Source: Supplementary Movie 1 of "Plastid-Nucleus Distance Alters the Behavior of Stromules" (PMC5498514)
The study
Stromules are thin, stroma-filled tubules that extend from plastids. The authors map plastids and stromules relative to the nucleus across whole cells of the upper leaf epidermis of Arabidopsis thaliana, using still images and time-lapse movies.

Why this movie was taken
Still images cannot show how stromules come and go, so unchallenged mature rosette leaves of a double-marker line (wild type transformed with pLSU4::pn) were filmed by confocal microscopy. Green is FNRtp:eGFP (plastid stroma, including stromules), red is H2B:mCherry (nuclei), blue is chlorophyll. Bright green plastids and red nuclei belong to the epidermis; larger, round blue signals are underlying mesophyll plastids. Each frame is a maximum projection of a z-stack, 3 min apart, 30 frames; the printed clock (h:min) runs from 00:00 to 01:30. One cell is outlined in white, with plastids numbered 1–7 in the first frame. Scale bar 10 µm.

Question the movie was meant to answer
How do individual plastids and the nucleus move within one cell, and when and where do plastids have stromules?

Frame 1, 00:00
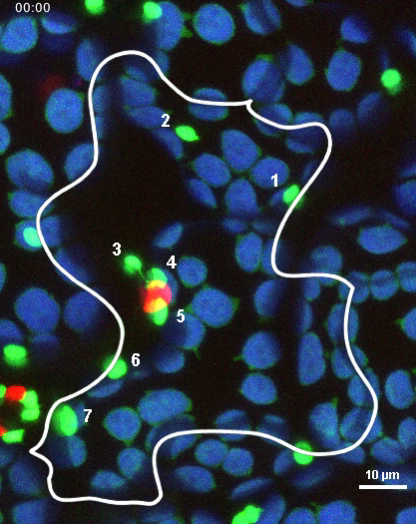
The outlined cell is a lobed pavement cell of the leaf epidermis. In such cells a large central vacuole usually confines the cytoplasm to a thin layer under the wall, about 100 nm where no organelle lies (PMC11094753), plus strands leading to the nucleus. Actin and myosin drive movement through these tracks, carrying plastids and nucleus along. From other work, stromules are plastid envelope drawn into a tubule; in Nicotiana they extend along microtubules and are held at actin anchor points (PMC5815851), and they can extend or retract within minutes. FNRtp:eGFP fills the stroma and so reveals them, while H2B:mCherry marks chromatin. The movie asks whether a plastid's position near the nucleus goes with having a stromule, in tissue that has not been challenged.

At the start, the cell's seven plastids are unevenly distributed. Plastids 4 and 5 flank the nucleus and overlap its H2B signal, although a projection cannot prove contact. Plastid 3 sits close by, and a thin stroma-filled thread runs from it toward plastid 4 and the nucleus, probably a stromule. Plastids 1, 6 and 7 are compact bodies near the cell's edge; plastid 2 lies apart, with tapered ends but no clear tubule. Next to the outlined cell, two small nuclei, the fully visible one about 4 µm across, lie about 8 µm apart with plastids packed around them. They are probably the guard-cell pair of a stoma, cut by the field edge, so their clustering may reflect small cell size and says little about pavement cells.

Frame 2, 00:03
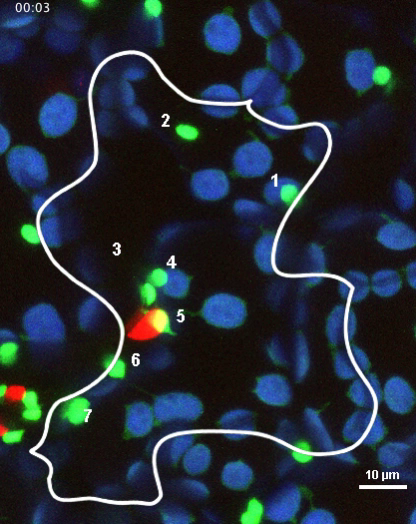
The nucleus is being moved through the cell, and its plastids are moving with it. In 3 minutes it travelled about 6 µm, mainly along the cell toward plastid 6, and changed from compact to a teardrop about 9 µm long whose tapered end nearly reaches the bulging side wall. The small neighbouring nuclei stayed put, so this is not sample drift. In plants, actin and myosin XI-i, tethered to the nuclear envelope, drive nuclear movement; in Arabidopsis pavement cells, attached plastids can also move the nucleus along actin on their own envelopes in strong blue light (PMC4911103). Pulling from the tapered end is probable here, though squeezing through a narrow strand, or the nucleus tilting into the plane, could give the same shape.

Plastid 5 still overlaps the H2B signal and has grown a short, pointed stroma-filled extension facing away from the nucleus, probably a new stromule. Plastids 3 and 4 now lie together behind the nucleus, one with a faint stromal thread reaching toward it; which is which is uncertain across this gap. The earlier thread from plastid 3 is no longer distinguishable. Plastids 1, 2 and 6 barely moved, while 7 shifted about 3 µm inward, so motility is local rather than cell-wide.

Beneath the epidermis, mesophyll chloroplasts are leaving the cell faces, and their chlorophyll area fell by nearly half. This resembles avoidance of strong light, so the imaging light may already be acting on the tissue.

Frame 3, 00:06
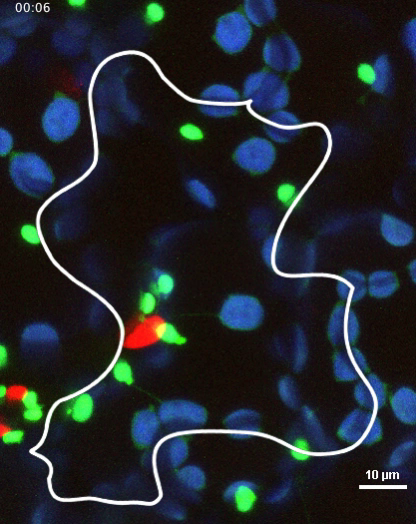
The nucleus has nearly stopped against the cell edge, advancing only 1 to 2 µm after its earlier 6 µm run, yet it stays stretched, so some pulling or confinement probably persists. The closer of plastids 3 and 4 followed it, and a short stromal stub from it reaches the H2B signal; faint stroma still lies between the two plastids.

Plastid 5 is slipping toward the nucleus's trailing end. Its overlap with H2B has shrunk as its body moved in the direction its extension pointed, and the thin extension is now a thick, blunt beak. The body may have been drawn toward an attached tip, or stroma may have flowed into it. Plastid 6 has also formed a short beak, pointing inward.

The faint thread in line with plastid 6 probably belongs to the mesophyll chloroplast at its other end, where part of it was already visible. Another mesophyll chloroplast moved about 4 µm away from the nucleus while its stromule lengthened to about 8 µm, its tip lying close to where the visible part had ended. That would fit an anchored tip, but the printed plastid label covered this spot at 00:03, so the tip's earlier position is uncertain. Plastids 1 and 2 stayed compact.

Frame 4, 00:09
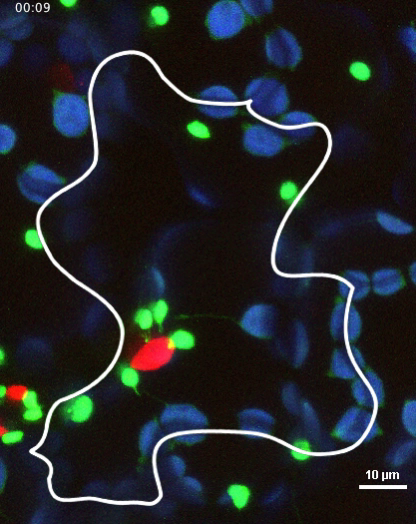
The nucleus has resumed its run along the cell toward plastid 6. It travelled about 5 µm, broadly continuing its first run but veering about 35° away from the wall it was pressed against. It filled out from a teardrop to an oval, widening from about 5 to 6 µm without becoming shorter. The pause at the bulging wall followed by a veer could mean that the nucleus slid past an obstacle under a continuing pull, or that the pull switched to another actin track; the frames do not decide.

Plastids 3 and 4 followed by roughly 3 to 6 µm, each now with a fine stromule pointing at the nucleus. These could be tethers or tubules drawn out along shared cytoskeletal tracks; the movie cannot say which. Plastid 5 kept its overlap with the trailing pole. Its beak is gone and its body has rounded, so that extension lasted only minutes.

Plastid 6 now abuts the leading pole, its beak drawn into a thinner stromule facing away from the nucleus. The mesophyll chloroplast moved another 4 to 5 µm, drawing its stromule out to nearly 14 µm, while the tip, now visible in both frames, shifted only about 1 µm. That supports an anchored tip, though the anchor is unseen.

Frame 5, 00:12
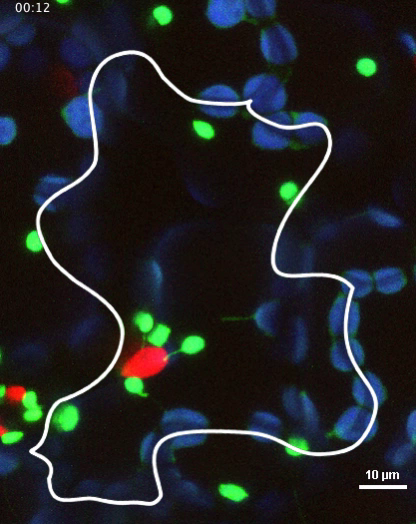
Plastid 5 has separated from the nucleus but remains linked to it by a stromule. The nucleus slowed, advancing only 2 to 3 µm toward plastid 7's side of the cell, while plastid 5's body moved about 2 µm the other way. A thin stromule about 4 µm long now bridges the gap, its tip overlapping the nucleus's trailing pole where the body had overlapped before. That is what a tip held at or near the nuclear surface would produce, with separation drawing out the tubule, though active extension toward the nucleus would look similar.

One of plastids 3 and 4 closed in by about 5 µm and now abuts the nucleus, its stromule gone; the other kept its place and a faint tubule pointing there. Plastid 6 stayed against the nucleus, its stromule now hooked.

The mesophyll chloroplast's stromule roughly halved as its tip drew back about 10 µm, so any anchor there was temporary and has probably released.

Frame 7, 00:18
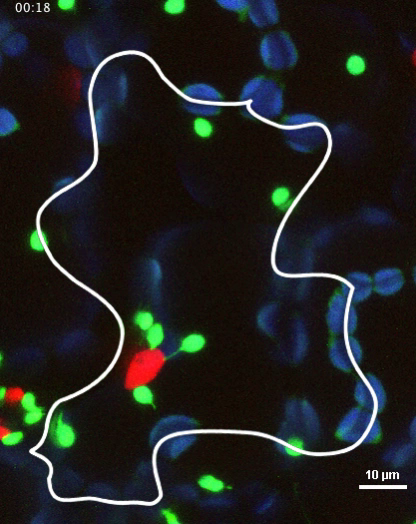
The nucleus has stopped travelling and is pivoting. Its centre shifted only about 1 µm in 6 minutes, but the pole beside plastid 6 swung about 3 µm while the opposite pole, reached by plastid 5's stromule, barely moved. Forces on the nucleus are therefore probably unbalanced rather than absent.

Plastid 6 moved with the swinging pole, its hooked stromule reduced to a short point, so it seems coupled to the nucleus or carried on the same track. Plastid 5 kept its roughly 4 µm bridge throughout, showing that a stromule can persist for minutes without further separation. Of plastids 3 and 4, the nearer tapered toward the nucleus, while the other's faint tubule disappeared.

Plastid 7 moved 3 to 4 µm away and by the end trailed a new stromule ending where its body had been. This suggests an anchored tip, with no nuclear contact visible. The mesophyll chloroplast's stromule vanished, probably by continued retraction, though it may have left the imaged depth.

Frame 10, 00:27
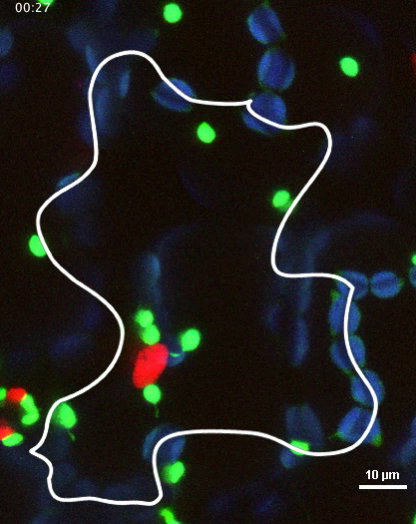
Plastid 7 has doubled back and replaced its stromule with one on the opposite side. The old tubule thinned and was gone by 00:24, as the body returned about 4 to 5 µm toward where its tip had been. The new stromule lengthened while its tip stayed almost still near the body's former position. This again fits an anchored tip, with the body's direction of travel setting where the tubule forms.

The nucleus shifted only about 1 µm while still turning, and plastid 6 kept pace with its moving pole. Plastid 6's stromule roughly doubled to nearly 3 µm, still pointing away from the nucleus. Plastid 5's stromule changed from straight to bent as its body came slightly closer, so the bridge has probably gone slack and is not pulling the two together. The nearer of plastids 3 and 4 rounded up against the nucleus without a stromule.

In the cell below, a plastid lost its stromule by 00:21 and moved about 8 µm in all, so travel need not draw out a lasting tubule.

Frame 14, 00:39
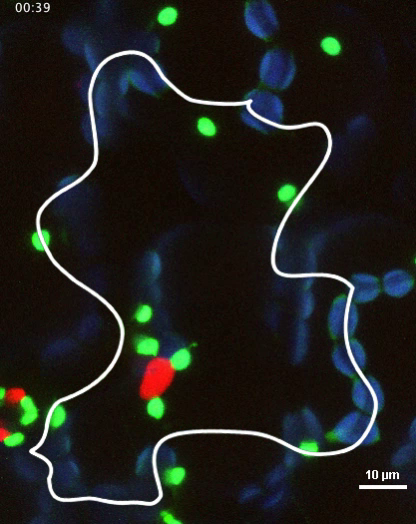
Plastid 5 has docked again at the nucleus, using up its bridge. The bent stromule straightened, then shortened and thickened as the body closed in, and by 00:36 the body touched the nuclear pole. My earlier suggestion that the bridge was not pulling now looks doubtful, although other forces could have carried the body. A new, roughly 3 µm stromule then formed on plastid 5's far side, its tip near the body's former position, probably trailing from an anchor.

The nucleus, almost stationary until 00:33, advanced 2 to 3 µm toward plastid 6's side. Plastid 6 moved ahead of it and absorbed its own stromule by 00:39: the tip stayed fixed while the body advanced onto it, again fitting an anchor. The nearer of plastids 3 and 4 briefly bridged its gap to the nucleus with a stromule, then followed; the other stayed behind.

Plastid 7 edged away, its stromule lengthening and thinning, then gone by 00:36. Retraction or breakage could explain this.

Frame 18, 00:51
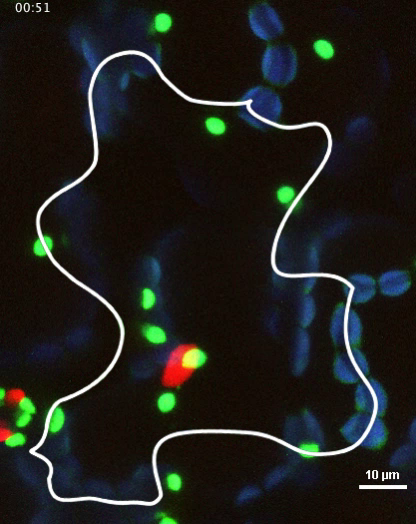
The nucleus has reversed and now travels toward plastid 5, advancing 5 to 6 µm over 12 minutes while the small neighbouring nuclei stay put. At 00:42 its long axis first swung about 25° toward plastid 5, then swung back as it travelled. It kept its length of about 10 µm, so it turned into the new direction instead of being stretched. An off-centre pull, probably myosin-driven, would turn it before moving it.

Plastid 5's stromule had become a broad beak by 00:42, and its body advanced about 3 µm until the beak was absorbed by 00:51. The nucleus outpaced it, so their overlap grew; one may now lie above the other.

Plastid 6 has gone from leader to follower. The nucleus left it behind, opening a gap of 2 to 3 µm spanned by a faint stromule by 00:42. Its body then followed by 2 to 3 µm, leaving a short stub toward the trailing pole. This repeats plastid 5's earlier bridge, supporting attachment near the nuclear surface, though a shared track remains possible.

The nearer of plastids 3 and 4 lost contact, pointed a fine stromule at the nucleus around 00:45, then lost it. Both moved about 3 µm away, so association with the nucleus is not permanent.

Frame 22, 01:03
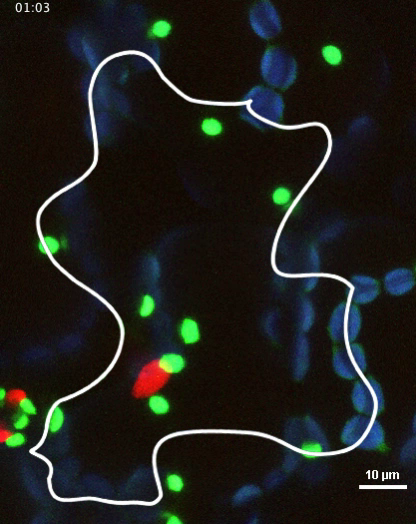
The nucleus has reversed again, retreating 6 to 7 µm from plastid 5's side toward the neighbour with clustered plastids, all of it by 00:57, before shuttling by only about 1 µm per frame. Plastid 5 followed by nearly 5 µm. It formed a beak away from the nucleus whose tip first marked the body's former edge, then pulled in, leaving the plastid rounded at the trailing pole.

Plastid 6's stub swung round as the nucleus passed, keeping its tip at the nuclear surface until the two met at 01:03. A shared track explains this swivel less easily than attachment to or near the nucleus.

The nearer of plastids 3 and 4 extended a 2 µm stromule sideways by 00:57, and by 01:00 its body occupied the tip's former position after a jump of about 4.5 µm, briefly trailing a stromule back toward the nucleus. Here the stromule led, so my idea that travel direction sets where tubules form was too simple. In Nicotiana epidermis, chloroplast bodies likewise often move in the direction of their stromules, which extend along microtubules (PMC5815851); the tip was probably pulled first here, with the body following.

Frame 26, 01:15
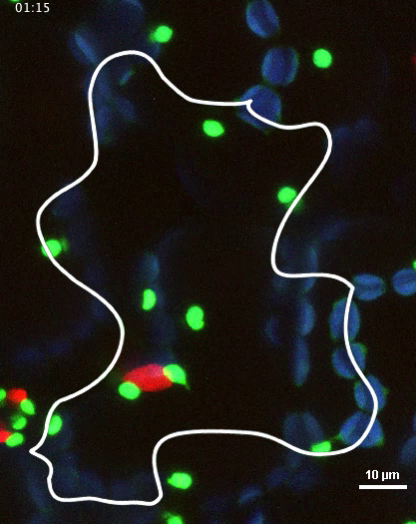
The nucleus is again pivoting rather than travelling. It lurched about 3.5 µm toward the neighbour with clustered plastids by 01:06 and then shuttled back, ending within about 1 µm of its start. From 01:06 its long axis turned about 45°, while the neighbour's nuclei stayed put. Opposing pulls acting on different parts of the nucleus would produce this.

Plastid 6 travelled about 7 µm along the nucleus, from its flank to the pole opposite plastid 5. It turned in the same sense as the nucleus but farther, about 70° around the nuclear centre, so any link between them must slide or re-form; a fixed attachment is now less likely. Its short points kept changing direction and none lengthened.

Plastid 5 kept its overlap with the nucleus but switched polarity. A beak lay over the H2B signal at 01:09 and 01:12, then by 01:15 it had shrunk and a roughly 2 µm stromule pointed away. The nearer of plastids 3 and 4 drifted 3 µm farther off without a stromule.

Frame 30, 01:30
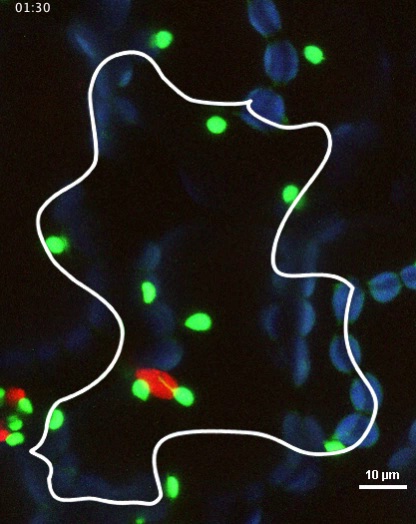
The nucleus and both flanking plastids are moving as a group. After edging about 2.5 µm across the cell by 01:21, the nucleus shifted some 4 µm toward plastid 5's side by 01:24, with plastids 5 and 6 covering 3 to 4 µm. They probably share an actin-driven track or are linked.

Plastid 5 switched polarity again. Its outward stromule reached about 3 µm, then by 01:24 its body occupied the tip's former position. A new, roughly 5 µm stromule now trailed back across the H2B signal, ending near the body's former inner edge. It may lie above, below or in a groove of the nucleus.

By 01:30, after a 6-minute gap, the nucleus's long axis had tilted about 30°, yet this stromule kept its direction and its tip shifted by well under 1 µm. The tip lay near the point about which the nucleus turned, so a tip fixed to the nucleus would itself have shifted only about 1 µm. An anchor on the surrounding cytoskeleton or ER fits slightly better, but nuclear attachment is not excluded.

Plastid 6 ended on the flank as the nucleus turned past it, with only brief points. The more distant plastids formed no lasting stromules, so in this cell stromules come and go mainly around the moving nucleus, plastid 7 being an exception.

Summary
The pavement cell moves its nucleus and plastids through cytoplasm probably confined between vacuole and wall; actin and myosin usually drive this, but neither was labelled. The nucleus ran about 6 µm by 00:03, paused at the side wall, then continued in broadly the same direction by 00:09. It mostly pivoted until 00:33, advanced toward plastid 6 by 00:39, reversed toward plastid 5 by 00:51, retreated 6 to 7 µm by 00:57, and turned repeatedly until 01:30. The small neighbouring nuclei, probably guard cells, stayed nearly still, which excludes sample drift.

Plastids 5 and 6 repeatedly regrouped with the nucleus. Plastids 3 and 4 followed early but separated after 00:39. Plastids 1 and 2 moved little and formed no clear stromules.

Stromules lasted from under 3 to more than 20 minutes: plastid 5's bridge persisted from 00:12 to 00:33, and plastid 6 kept a beak or tubule from 00:06 to 00:36. Some lengthened as the body left a stationary tip (plastid 7, 00:18–00:27); in others the body advanced to the tip's position (plastid 6, 00:39; plastid 5, 01:24). Stromules therefore probably bear or transmit tension at temporary anchors, as well as trailing passively.

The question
Partly answered. Movement is clear: the nucleus starts, stops, reverses and rotates (00:00–00:09, 00:33–01:03, 01:03–01:30), with plastids 5 and 6 usually beside it, while plastids 1 and 2 stay distant.

Stromules were transient and mostly formed on plastids near the nucleus, pointing toward it (plastid 5, 00:12–00:33) or away (plastid 6, 00:27). Plastid 6 formed its beak only once the nucleus had come within about 10 µm (00:06), and plastids 3 and 4 made only brief points once beyond about 12 µm (after 01:03). Proximity was neither sufficient, since docked plastids often lacked stromules (00:51), nor necessary, since plastid 7 formed them about 20 µm away.

One cell, 3-minute gaps (6 minutes before the last frame) and projections cannot establish nuclear contact, frequency across cells, or whether nuclear proximity causes stromules.

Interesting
Mesophyll chloroplasts left the cell faces and lined the side walls; their chlorophyll area fell by about 75% by 00:09 and 90% by 00:24. Individual chloroplasts slid sideways while epidermal plastids stayed sharp, so this is probably blue-light avoidance triggered by imaging, with focus drift at most a contributor (moderate confidence). In other work strong blue light also moves pavement-cell nuclei, through plastids attached to them (PMC4911103), so "unchallenged" may not be fully accurate, and plastids could be pulling this nucleus. Test: vary laser dose and film *phot2* and *chup1* mutants, keeping full z-stacks.

Plastid 5's stromule kept its direction and tip position while the nucleus turned about 30° (01:24–01:30). Its anchor may lie on cytoskeleton or ER, but the tip was so near the pivot that nuclear attachment predicts a shift of only about 1 µm. Confidence is low. Test: fast three-dimensional imaging with actin, microtubule, ER and envelope markers.

The nucleus lost the company of plastids 3 and 4 but kept 5 and 6, although plastid 6 slid around it. Nuclear association may be selective and renewable, or reflect shared tracks. Confidence is high for the separation, low for the mechanism. Test: photo-mark plastids, follow many cells, and compare *myosin xi-i* mutants or latrunculin treatment.

